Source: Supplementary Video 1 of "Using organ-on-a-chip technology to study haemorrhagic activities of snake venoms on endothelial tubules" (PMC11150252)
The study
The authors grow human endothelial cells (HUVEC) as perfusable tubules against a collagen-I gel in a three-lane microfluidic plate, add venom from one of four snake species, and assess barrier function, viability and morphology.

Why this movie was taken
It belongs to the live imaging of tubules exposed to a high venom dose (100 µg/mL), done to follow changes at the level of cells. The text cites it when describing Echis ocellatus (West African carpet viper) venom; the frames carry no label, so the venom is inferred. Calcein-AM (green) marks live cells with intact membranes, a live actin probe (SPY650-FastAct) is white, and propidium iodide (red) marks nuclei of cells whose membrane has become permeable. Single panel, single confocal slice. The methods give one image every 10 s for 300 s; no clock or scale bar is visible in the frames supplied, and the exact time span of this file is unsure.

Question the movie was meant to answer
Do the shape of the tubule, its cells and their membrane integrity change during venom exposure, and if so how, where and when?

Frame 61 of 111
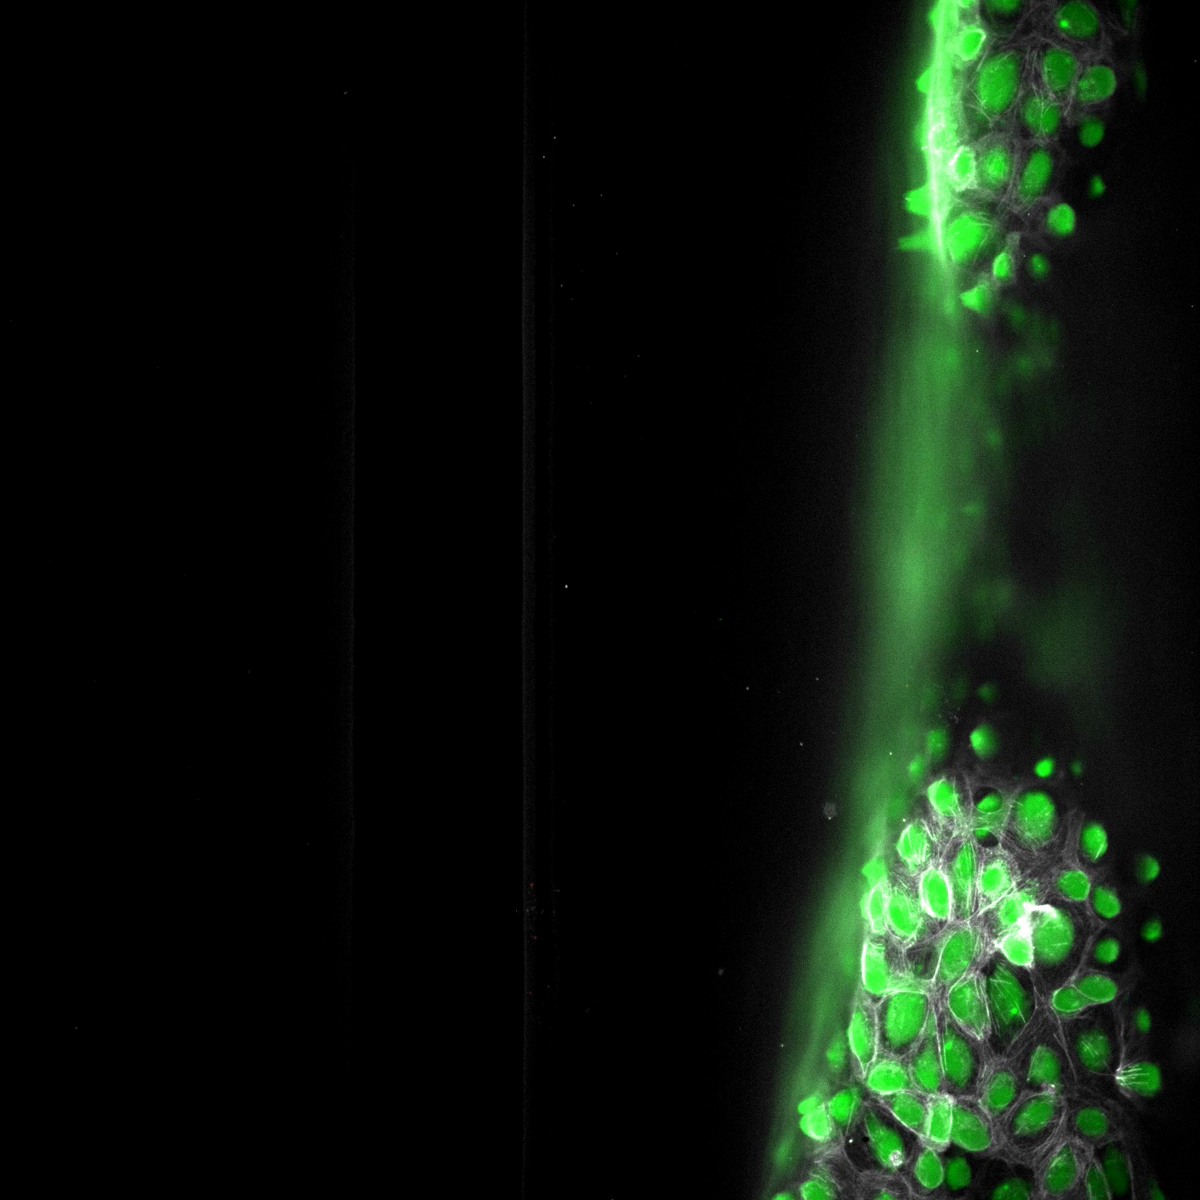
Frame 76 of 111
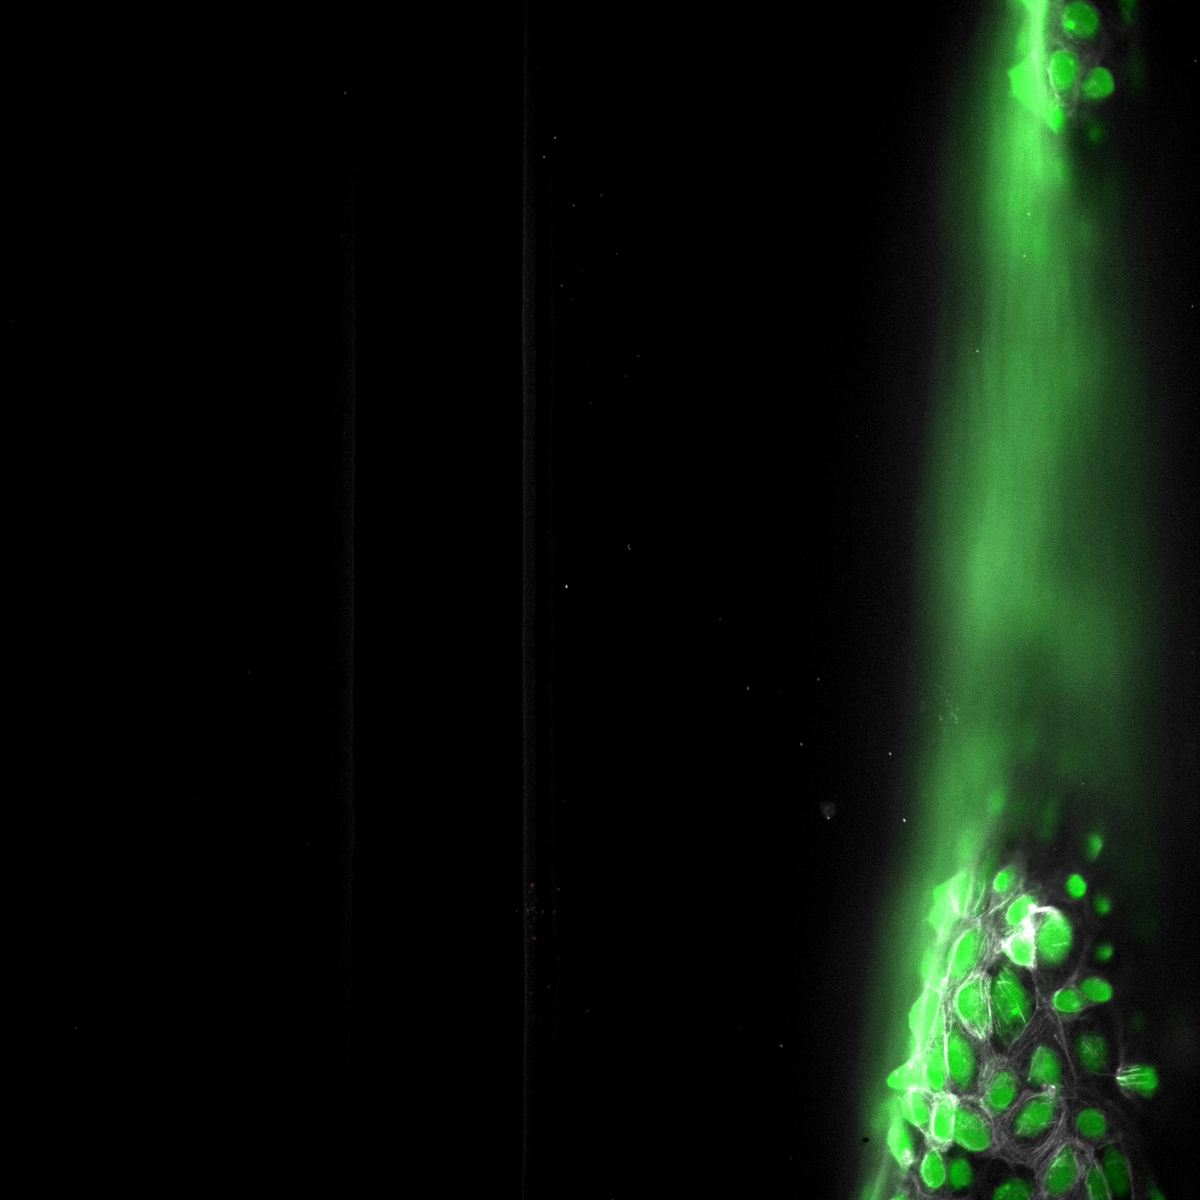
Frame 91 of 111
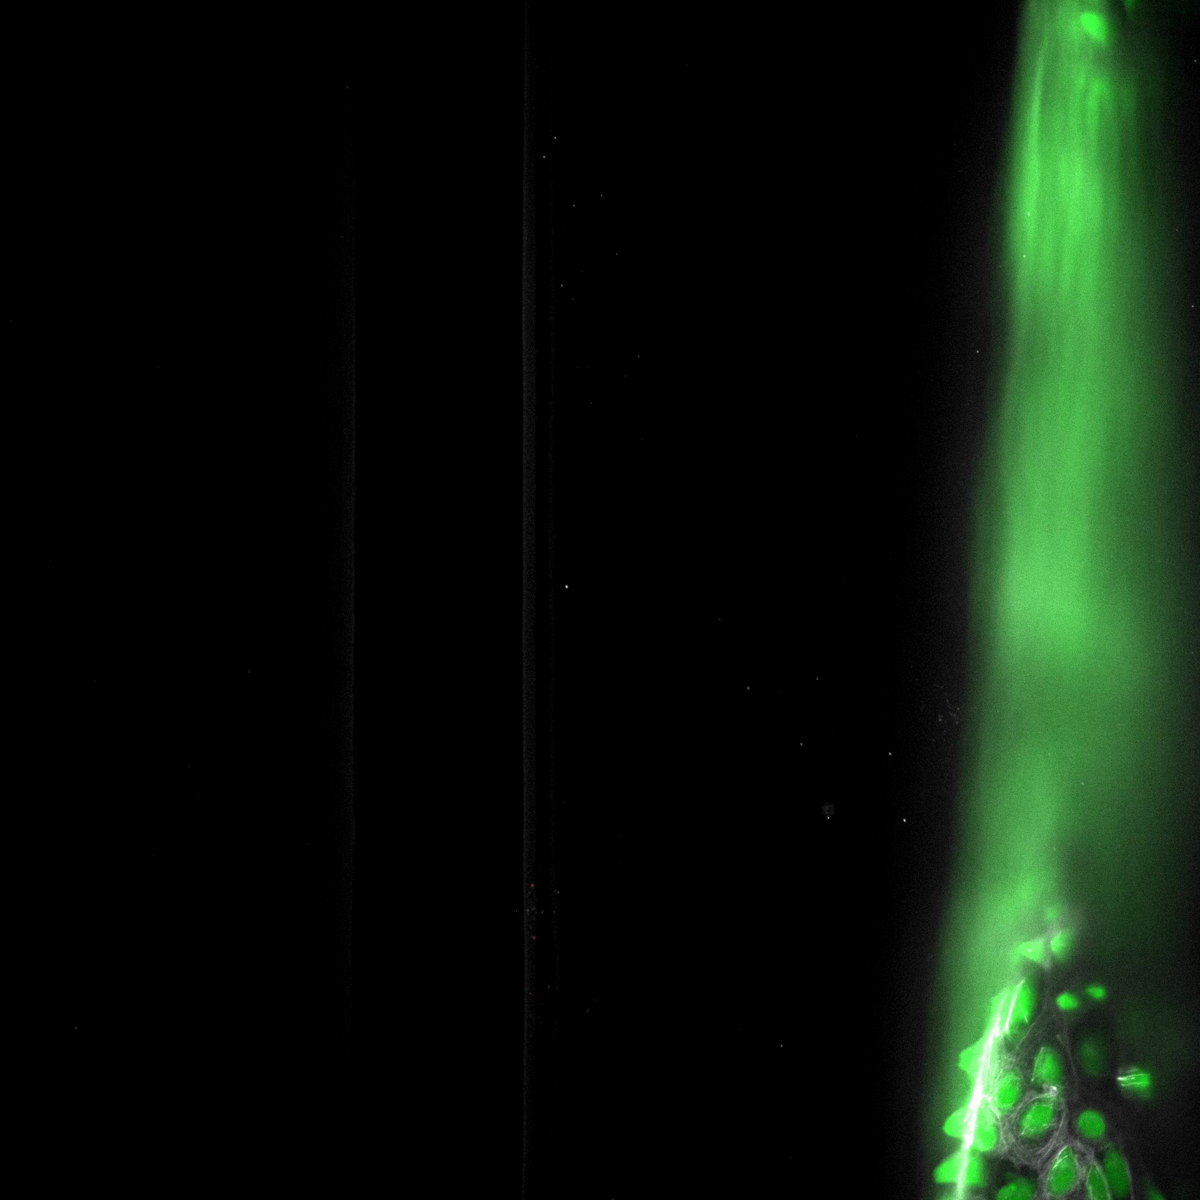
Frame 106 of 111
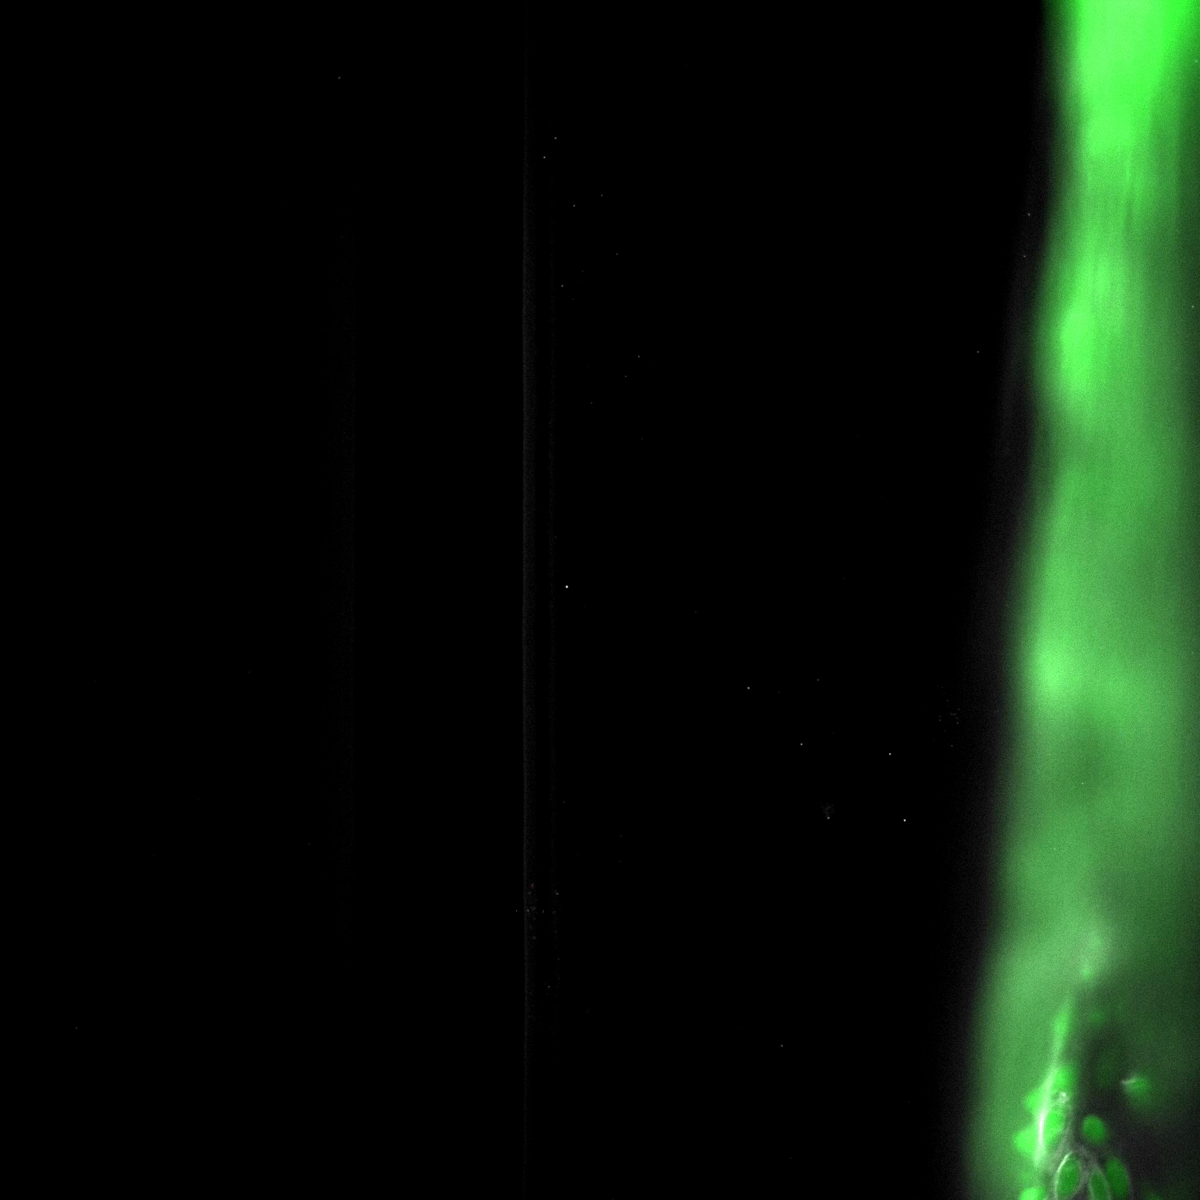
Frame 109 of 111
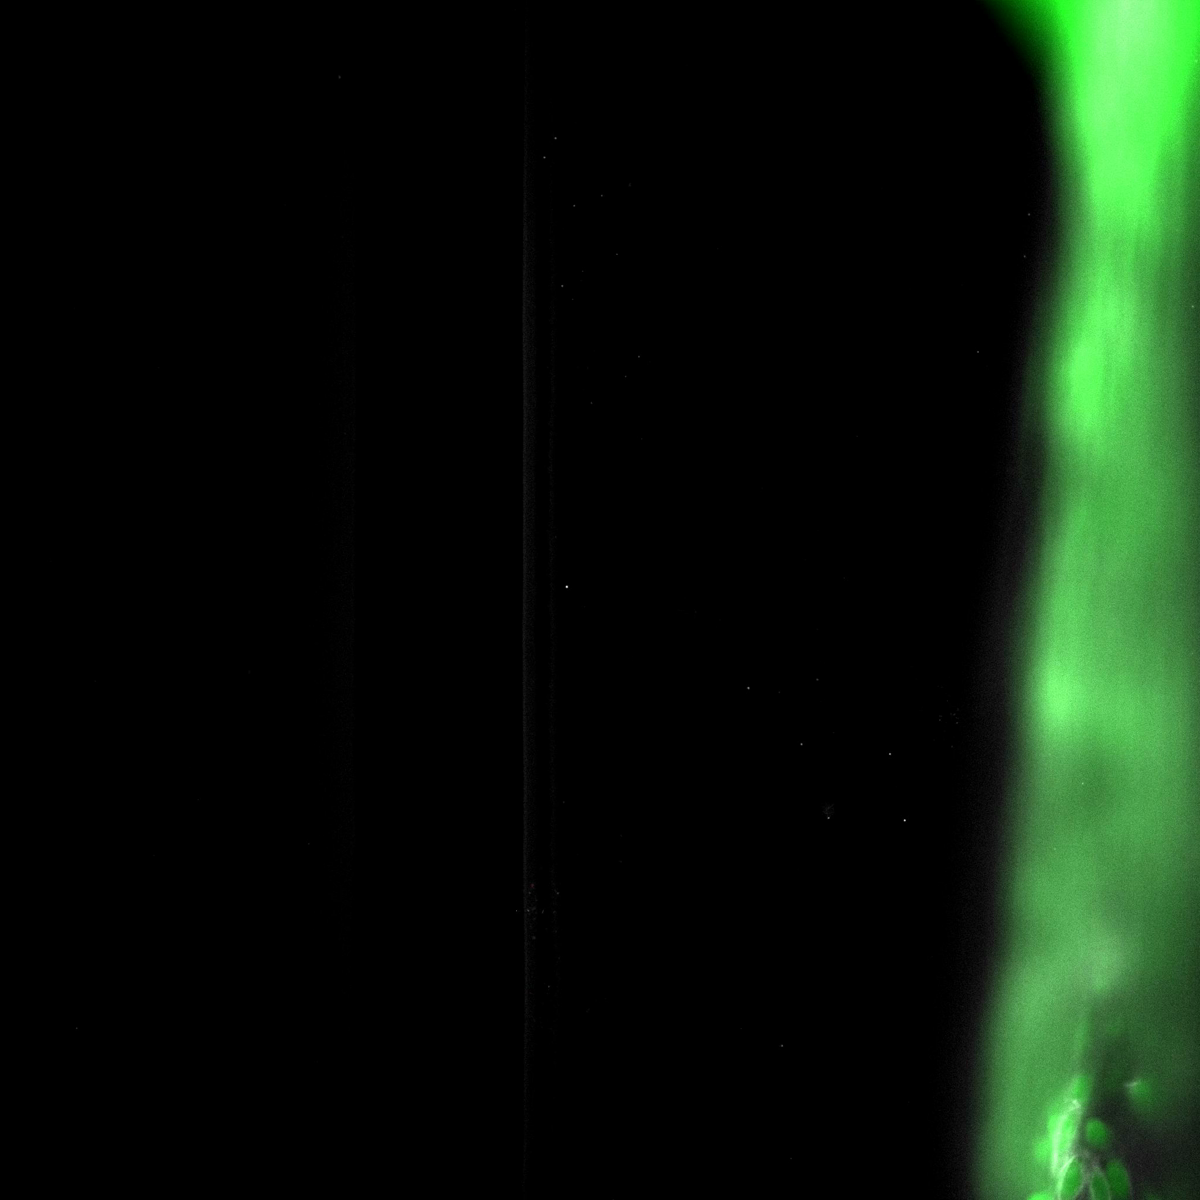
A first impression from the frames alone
A long strand splits from the sliding wall, stays in place and quickly loses calcein, leaving a weak actin-channel line. Seen: a calcein-bright strip lies at the edge of the band at frames 91-96. By frames 99-102 a dark gap separates it from the inward-moving bulge, its calcein is mostly gone and a thin grey line remains close to its original position. The line is longer than several of the cells seen earlier, and fades by about frames 105-106. Inference: this could be a row of cell margins drained of cytoplasm, torn cells that lost calcein, or an actin and matrix sleeve from which the wall has pulled away. If cells tore, it would be the only local sign of membrane failure in the movie, although no propidium-positive nuclei accompany it. Loss of focus is a simpler alternative.

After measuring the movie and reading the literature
Grey line left behind a peeling vessel wall
As a lab-grown blood vessel peels from its gel in snake venom, one thin line at its edge lags behind and turns from green to grey; most of that change follows from the movie's display settings, though the line does carry somewhat less live-cell dye than its surroundings and the reason is not known.

What cannot be settled comes first: this is one line, in one tubule, in one compressed movie. Without raw channels or a z-stack, neither its identity nor a membrane tear can be tested, and two of my own added tests went against my first reading.

When this tubule meets high-dose venom (inferred Echis ocellatus), its wall slides inward off the gel. The first reader saw a green strip at the edge come loose, stay, and turn grey.

The line is real. The file holds 37 unique images, and the episode covers six of them, about 300-350 s. A ridge appears at frame 91 and is separated from the bulge from 97. Between 94 and 97 it steps outward in 5 of 5 rows at y 150-320, by 10-16 px, then lags while the calcein edge at y 240 retreats 40 px. Two neighbouring ridges may have been read as one.

The change from green to grey is mostly display. Green is cut at a floor, so any dim fringe of this band looks grey even before the line exists. Figure 6, shown with other levels, has a faint green background there. A floor model fitted to earlier frames predicts calcein falling from 109 to 19 between frames 94 and 100; the line falls from 85 to 13.

A smaller effect is left over. The line is below prediction in 8/8, 7/7 and 5/6 readable rows at frames 94, 97 and 100, while tissue just inside it is at 0.92-1.06. Its local calcein-to-actin contrast drops from about 1.3 to 0.25 over frames 91-100, whereas interior stripes keep theirs. Upper rows worsen with time; lower rows do not. Harsh compression could imitate the contrast loss, moderate compression could not. Nor does the line broaden as it fades, so simple defocus is not supported.

The best reading is an actin-rich, calcein-poor edge, first overlaid by haze from the wall and then exposed as the wall leaves. This is inference. Tearing with calcein loss remains possible; 35 ridge points show no propidium, which is weak evidence without a nucleus in view.

The paper reports delamination with intact membranes, its Figure 6 stops before this event, and its 90 min figures show no such line, though collapsed tubules are propidium-positive by then. The opened review describes the same kind of viable detachment. What is left as new is a single lagging edge line, of modest interest.

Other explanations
1. Torn or permeable cells losing calcein, about 15%. For: contrast ratio falls from 1.3 to 0.25 over frames 91-100; upper rows fall to 0.29-0.50 of prediction. Against: the shortfall exists while the line is brightest; lower rows do not worsen; no PI at 35 points, weak evidence without an in-focus nucleus.
2. Ordinary wall layer with no true shortfall, only floor, compression and defocus, about 15%. For: harsh simulated compression removes the calcein ridge (0.3 predicted at frame 100). Against: interior stripes in the same frames keep calcein contrast, width does not grow, and 20 of 21 readable rows lie below prediction.
3. Matrix sleeve, about 5%. For: gel side, slow. Against: bright in both dyes at frames 91-94; neither dye labels matrix (established knowledge).
Other, about 5%. Stage drift is excluded: a bright speck is fixed within 1 px from frame 61 to 109.

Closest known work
Nearest: PMC11150252 (source; passages, Figures 3-7 and supplement opened). Same tubule: delamination with membranes reported intact. Left as new: one lagging, calcein-poor edge line after 300 s.
PMC4848620 (passages opened): snake venom metalloproteinases detach cultured endothelial cells by cleaving the substrate; detached cells stay viable for hours. Same process; no split line or tubule recoil in the passages read.
PMC10094922 (passages opened): C. atrox venom retracts HUVEC over 3 h in 2D; slower, another species.
PMC5161479 (opened; the passages returned were not informative).
PMC2861698 (not opened, search opening only): bacterial detachment of brain endothelium.
Four further searches beyond the first found no closer case.

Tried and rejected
My first conclusion, that both dyes fall in proportion and nothing but display is involved, did not survive the added tests; I withdrew "artefact". Defocus as the cause of fading: width did not increase, although that width comes from smoothed second-derivative zero crossings and is coarse. A pooled-row calcein lookup was replaced by row-matched fits.
Limits: the flank control at A about 45 is itself imperfect (median ratio 1.05-1.08 at frames 70-79, 0.86 at 91, 0.94 at 106, 1.17 at 109), so a shortfall of about 15% is within its drift; 25-35% is not. The upper inside-gap rows are also low (0.66-0.75 in single rows), so the top end is least certain. JPEG stands in for the unknown movie codec. A simulated halving of both signals predicts C 36 at frame 94 and 5 at 97 against observed 85 and 31; it is only a rough sensitivity check. PI positive control: 541 red pixels in frame 1. Ridges at frame 106 are near noise.

